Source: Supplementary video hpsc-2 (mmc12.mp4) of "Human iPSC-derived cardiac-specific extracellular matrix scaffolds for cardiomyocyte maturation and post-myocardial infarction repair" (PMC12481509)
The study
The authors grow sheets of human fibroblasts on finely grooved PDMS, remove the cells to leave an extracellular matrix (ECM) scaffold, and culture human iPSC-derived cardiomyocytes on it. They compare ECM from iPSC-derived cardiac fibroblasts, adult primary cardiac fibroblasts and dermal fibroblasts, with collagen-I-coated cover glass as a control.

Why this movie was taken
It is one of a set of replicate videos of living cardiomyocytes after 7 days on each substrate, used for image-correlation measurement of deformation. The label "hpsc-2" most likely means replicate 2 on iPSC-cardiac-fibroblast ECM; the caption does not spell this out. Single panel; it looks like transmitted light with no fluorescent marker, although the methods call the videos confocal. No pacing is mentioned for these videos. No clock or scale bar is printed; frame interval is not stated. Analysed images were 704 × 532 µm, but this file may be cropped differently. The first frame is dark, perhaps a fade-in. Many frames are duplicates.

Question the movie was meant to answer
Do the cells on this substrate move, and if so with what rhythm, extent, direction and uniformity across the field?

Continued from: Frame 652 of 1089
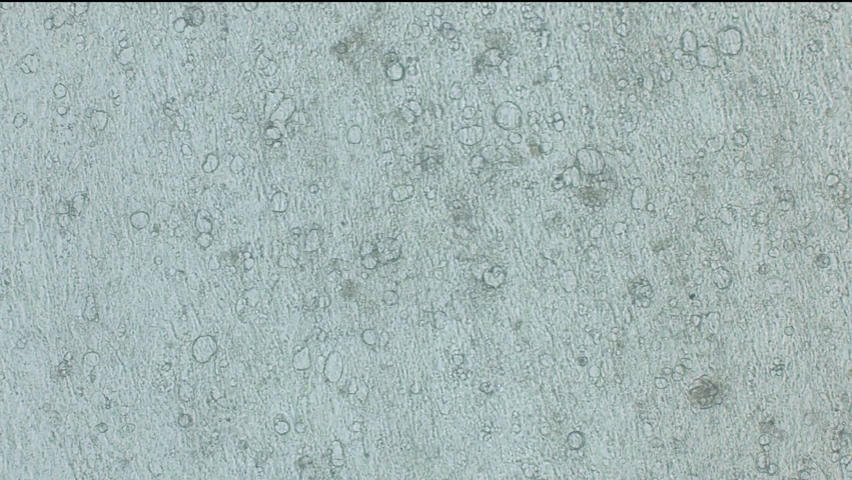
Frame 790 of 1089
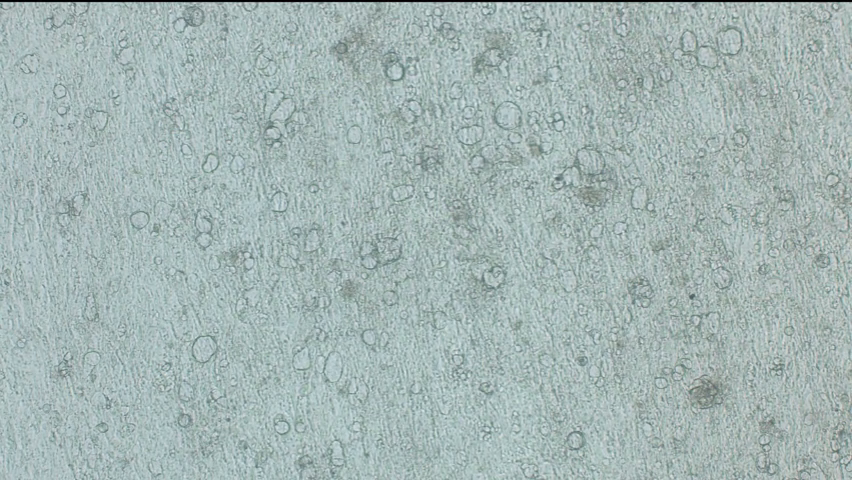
The cardiomyocytes relax fully soon after frame 652, beat again at about frames 695 and 749, and lie at rest at frame 790. Both intervals are 54 frames, and each beat has nearly the same size as those before it, so there is no sign of rundown, alternation between large and small beats, or rising resting tension.

The map of movement is also repeated closely from beat to beat. The clear body beside the largest ring, the oval cell with its attached sphere and the lobed body below each take the same small path out and back. Stable cell-to-cell differences in strength or anchorage would produce such a fixed pattern, whereas changing activation sites would shuffle it. In the relaxation after each beat, the far end of the field again returns slightly later than the end near the large clear rings, which fits the order of activation seen earlier. These images show the mechanics only; whether the late-returning cells are activated later or clear calcium more slowly needs a calcium or voltage reporter.

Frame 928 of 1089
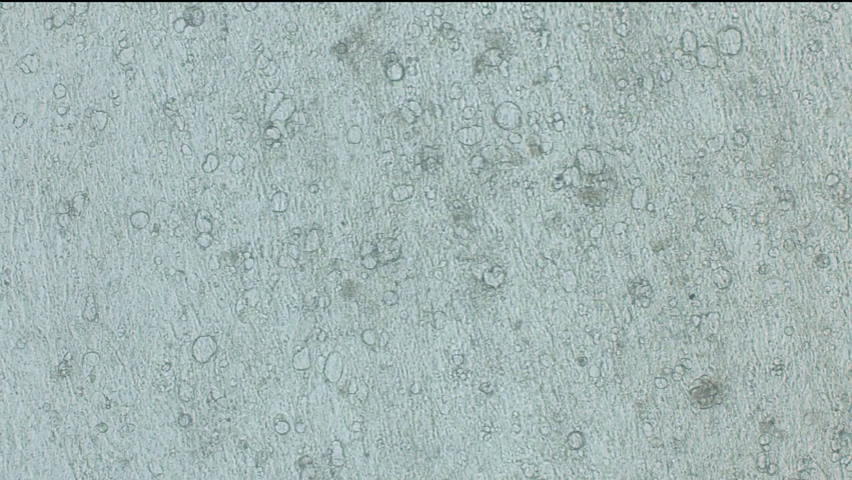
The cardiomyocytes beat three times, at about frames 803, 863 and 917, and frame 928 falls at the end of the third contraction, with most of the excursion still present. Intervals of 54, 60 and 54 frames keep the rhythm regular within the resolution of the recording.

The first two beats show how contraction spreads. At frame 803 the cells near the large clear rings are almost fully displaced while the far end is little more than half way, and before the second beat the ringed end is again well ahead of the far end, which has hardly moved. The delay is no more than about 0.2–0.4 seconds if playback is near real time, so the sheet behaves as one coupled unit led from one side; gap junctions are the likely route, but they are not stained.

The large ring-shaped body, the vacuolated body with its granular aggregate and the heart-marked body travel out and back with the layer without being shed. They are therefore probably attached to it or part of it, although loosely settled cells could also be carried by such small movements.

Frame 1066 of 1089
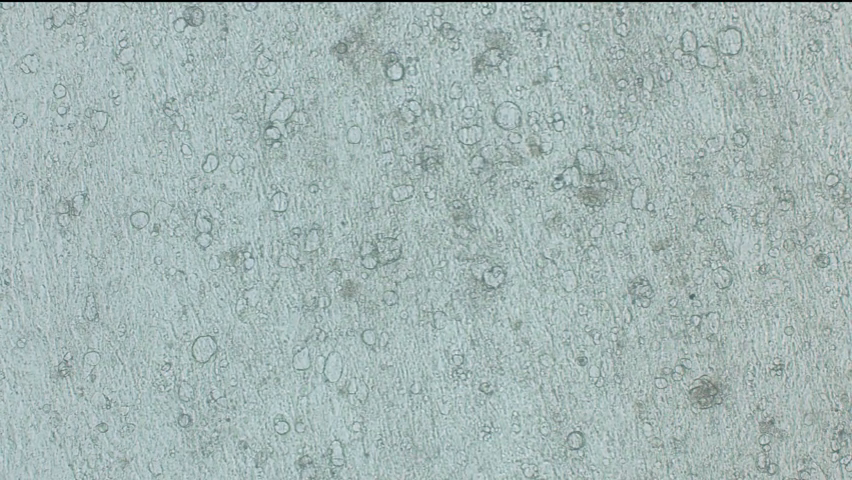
The cardiomyocytes relax soon after frame 928, beat at about frames 971 and 1025, and are back at rest by frame 1066. Both intervals are again 54 frames. The sheet has now made nineteen full or partial contractions since the opening recoil, at 48 to 60 frames apart, so it is a regular spontaneous rhythm, near 30 per minute if playback is near real time.

Each beat reaches its full excursion within one image, is held for about 12 frames and is mostly released by the next, leaving roughly two thirds of the cycle at rest. The resting geometry is the same after every beat, apart from a very slow, uniform drift far smaller than a beat that is more likely stage or image drift than creep of the cells. The unchanging size and pattern of movement show that the cells keep firing, contracting and relaxing without contracture or detachment. In related work on iPSC-cardiomyocytes grown on matrix from iPSC-derived cardiac fibroblasts, spontaneous beating began around day 5 (PMC10669368), so active beating at day 7 is expected.

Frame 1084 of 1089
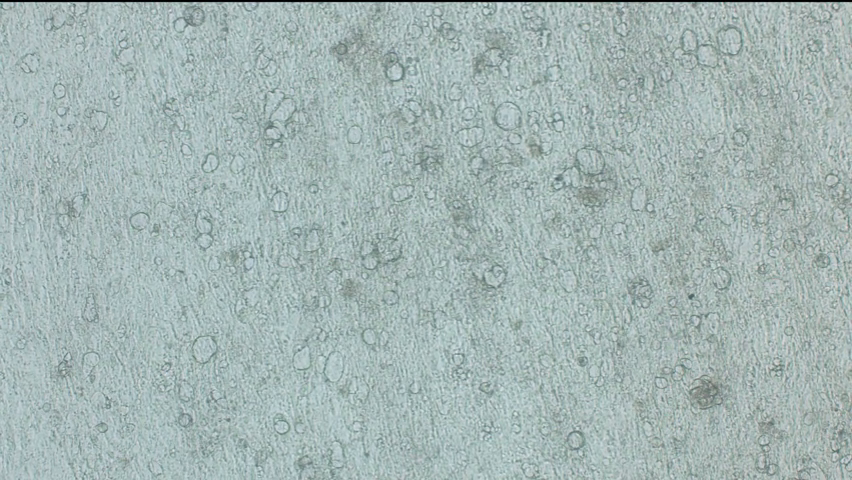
The cardiomyocyte sheet contracts once more, and the interval ends with it still shortened. The layer lies at rest until about frame 1077; by frame 1079 the whole field is at full excursion, and at frame 1084 nearly all of it is still being held. This is the twentieth contraction, 54 frames after the previous one, and it has the usual size and pattern.

Around the centre, the large ring-shaped body, the four-part cluster beside it and the heart-marked body have each moved by a few percent of the large ring's width, mainly along the matrix axis and not all in the same direction. Every region is displaced in the first image after rest, so any delay between the leading end of the sheet and the far end falls within about 0.2 seconds, if playback is near real time. The slight loss of fine detail accompanies real movement here, so compression alone does not explain the change. What the recording cannot tell is how much calcium or voltage change drives each twitch, because only the mechanical result is visible.

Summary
In iPSC-derived cardiomyocytes, an action potential admits calcium, released calcium lets myosin pull on actin, and calcium removal permits relaxation. Gap junctions can synchronise neighbours, while integrins transmit their force to the matrix. An aligned matrix can therefore orient both myofibrils and shortening.

In this movie, a nearly continuous, aligned layer beats throughout. The opening frames catch the end of a contraction, and twenty more begin between frames 47 and 1079, 48–60 frames apart and 54 on average. Each reaches full excursion within about six frames, is held for about twelve, and is mostly released by the next image (about 0.2, 0.4 and 0.2 seconds at 25–30 frames per second), leaving roughly two thirds of the cycle at rest. The movement is tiny but repeats with the same pattern: neighbouring patches shift in opposite directions, mainly along the texture, and return to the same resting geometry. Brightening over the first 240 frames (8–10 seconds) is a separate image change. There is no contracture or detachment.

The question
The movie answers this well. Rhythm: regular, about 28–33 beats per minute if playback is near real time; intervals are resolved only to about six frames. Extent: most of the layer moves under 2% of the width of the largest ring-shaped body, and the most mobile body about 6% (about 0.4 and 1.4 µm if the field is 704 µm wide, which is not certain). Local strain along the texture varies by about 0.8%, reaching about 3% in single patches, but the net length hardly changes. Direction: mainly within about 25 degrees of the texture axis. Uniformity: all regions beat together, but by unequal amounts; in several beats (frames 101–107, 365–371, 473–479 and 857–863) cells near the large clear rings move first and the far end last, within about 0.2–0.4 seconds. Frames 99 and 107, or 1077 and 1079, show rest against contraction. In earlier work on such a matrix, cycles lasted 3.26 seconds and strain varied by 0.005 (PMC10669368), measured over larger regions. One replicate of probable substrate identity cannot rank the matrices.

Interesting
First, contraction appears to enter from one end of the sheet and spread along the fibre axis, and the end that moves last also tends to relax last. This suggests a fixed leading region with conduction through coupled cells, as seen in other iPSC-cardiomyocyte sheets (PMC7511828). I am fairly confident of the order, less so of its cause, because only a few distinct images cover each beat and image readout could exaggerate it. Fast voltage imaging with connexin-43 staining would test it.

Second, shortening in some patches is matched by lengthening in others, so an aligned, synchronous sheet still produces almost no net movement. Uneven strength, uneven anchorage, or non-contracting cells could each explain this. The pattern is clear; its cause is open. Traction-force maps with α-actinin and troponin T staining of the same field would separate these.

Third, replicate movies labelled hpsc-1, hpsc-3 and collagen-1 beat at nearly the same interval (about 54–56 frames), while hDF-1 (about 50) and pri-1 (about 44) appear faster. The beat rate may therefore depend more on the cell batch or conditions than on a cardiac-specific matrix, but one or a few movies per group, with unstated frame rates, cannot show this. Rates from all replicates, with and without pacing, would.

